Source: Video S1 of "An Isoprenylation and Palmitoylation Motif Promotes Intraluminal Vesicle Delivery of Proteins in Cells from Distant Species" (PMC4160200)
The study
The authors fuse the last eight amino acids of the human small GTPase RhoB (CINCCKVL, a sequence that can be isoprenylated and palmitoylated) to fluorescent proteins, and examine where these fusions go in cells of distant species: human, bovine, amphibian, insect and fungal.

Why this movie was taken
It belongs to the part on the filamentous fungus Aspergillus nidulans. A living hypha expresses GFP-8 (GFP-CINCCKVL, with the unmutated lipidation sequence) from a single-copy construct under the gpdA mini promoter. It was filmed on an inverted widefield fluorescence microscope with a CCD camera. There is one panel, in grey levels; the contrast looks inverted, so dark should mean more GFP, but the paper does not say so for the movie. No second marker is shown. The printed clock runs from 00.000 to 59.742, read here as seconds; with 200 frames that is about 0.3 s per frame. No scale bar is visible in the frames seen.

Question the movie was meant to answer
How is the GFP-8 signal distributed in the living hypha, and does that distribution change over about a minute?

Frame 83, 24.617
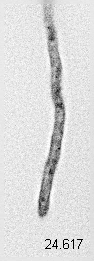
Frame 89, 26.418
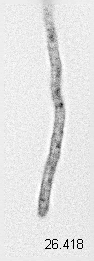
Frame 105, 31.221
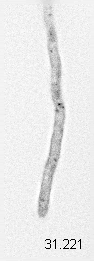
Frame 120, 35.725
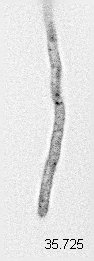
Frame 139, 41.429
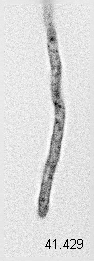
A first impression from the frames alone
The bend acts as a stopping and turning site for GFP-8 carriers. Seen: a carrier reaches the bend at about frame 89, overshoots, turns and comes back by about frame 98. A second ends a long backward run there at about frame 99. Others pause or turn there in frames 181-195, and GFP-8-rich patches remain throughout. Inference: the bend may hold a microtubule-organising site, microtubule overlap, a septation site or an organelle cluster that detaches carriers or switches their motors. Curvature could also simply trap them. The notes describe these stops one by one, not as a property of the place.

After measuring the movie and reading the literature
Moving compartments stop at bend, but not specially
In one fungal filament, two of five scored arrivals of moving fluorescent compartments at a bend ended in a stop or turn, no more than the half seen elsewhere, and the authors' own plot already marks the spot as likely contact with vacuoles.

What cannot be tested comes first: this is one hypha, filmed for a minute, with no vacuole, microtubule or septum marker and no second movie. The cause of any stop at the bend is untested.

The events the first reader named are there. One carrier comes from the tip side, passes the bend, turns at about frame 94 and returns by frame 99. A second runs backward some 80 px and comes to rest at the bend near frame 101, staying until about frame 125. Late in the movie two carriers turn at and just behind the bend.

The claim about the place is not supported. Five traced carriers arrive at the bend in six visits; two go straight through. Of five scorable visits, two end in a pause or turn, against 19 of 38 in other windows of equal length. The bend has 1 of 17 reversals (2.1 expected from traffic) and 3 of 26 pauses (3.2 expected). Some measurements point the other way: a generous list with every stationary spot gives 7 of 38 stops, enriched per unit length (p=0.015) though not per traffic (p=0.19), with 99 of 323 paused frames at the bend, and a rough automatic tracker found more slow frames there. Only a two- to threefold excess could have been detected. A modest tendency to linger remains possible.

The dense patches are long-lived bodies at px 90 and 103, with others along the hypha, although the hypha also loses focus behind the bend. One carrier, of five arriving, rests within about 1.5 px of the patch's earlier position; the local peak rises from 1.9 to 2.75 and falls back. That fits docking at a vacuole or late endosome. Fusion is not shown, and stops in general do not favour bright patches.

The source paper already has this. Figure 7C appears to be a mirrored kymograph of the same movie: its static lines and the arrival of the long run fall where this movie puts them. Asterisks at the two lines at the bend mark potential endosome-vacuole contacts. The paper says nothing about bends. Earlier work in this fungus shows early endosomes running between static late endosomal bodies, and a review explains turning by motor exchange and antiparallel microtubules.

So: true single events, an unsupported place effect, and a likely cause already drawn by the authors. What is left as new is a null count.

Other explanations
1. Static bodies at the bend cause a modest excess of dwell, not of turning: about 25%, overlapping with the main reading. For: carrier 14, paused frames and slow frames. Against: not significant once corrected for traffic; rests mainly on one carrier.
2. A microtubule-organising site, septum or microtubule overlap: about 7%, untested. For: turns in both directions; septa carry GFP-8 in the paper ('not shown'). Against: 1 of 17 reversals at the bend; patches look irregular rather than like a clean transverse plate.
3. Curvature traps carriers: about 4%. Against: the rearward curve (px 65-75) is at least as strong. That place cannot settle it, because 3 of 3 scored arrivals in px 65-80 also paused or turned, although only one full reversal (px 64) was nearby; the bend itself let 2 of 5 carriers straight through.
4. Focus: may add to patch density behind the bend, but cannot make the tracked turns.

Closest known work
PMC4160200 (source, opened; nearest): same movie; contacts at these static bodies are already marked. Left as new: only the counts of stops at the bend, which are a null result.
PMC2884189 (opened, passages): A. nidulans kymographs with fast two-way early endosomes running between static, probably late endosomal aggregates often beside vacuoles; no bend or turning statistics in the passages read.
PMC4148197 (opened, passages): review; turning explained, in Ustilago, by hopping between antiparallel microtubules or dynein loading; endosomes mature into late endosomes and vacuoles. No bend effect in the passages read.
PMC9882315, PMC10823093: seen only in search results, not opened.

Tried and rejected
- Automatic spot linking: with whole-movie background subtraction too few mobile tracks (8 and 3); without it at z>5 too many, mostly false (106). Only z>6 without subtraction (31 tracks) served as a rough check; it recovered visible turns at frames 69, 94, 172 and 188.
- Preference of stops or turns for bright static patches: none found (p=0.16 and 0.46).
- Lasting gain of the bend patch after docking: none in the integrated ratio. The smoothed local peak, however, stays somewhat higher after than before (1.93 against 1.75, frames 140-165 against 40-88), so some transfer is possible but not shown.
- Hand-seeded traces were chosen by one reader and omit faint carriers; the generous list was added to offset this.
- Eight searches found no paper on hyphal bends as endosome stopping sites; title and abstract level only.

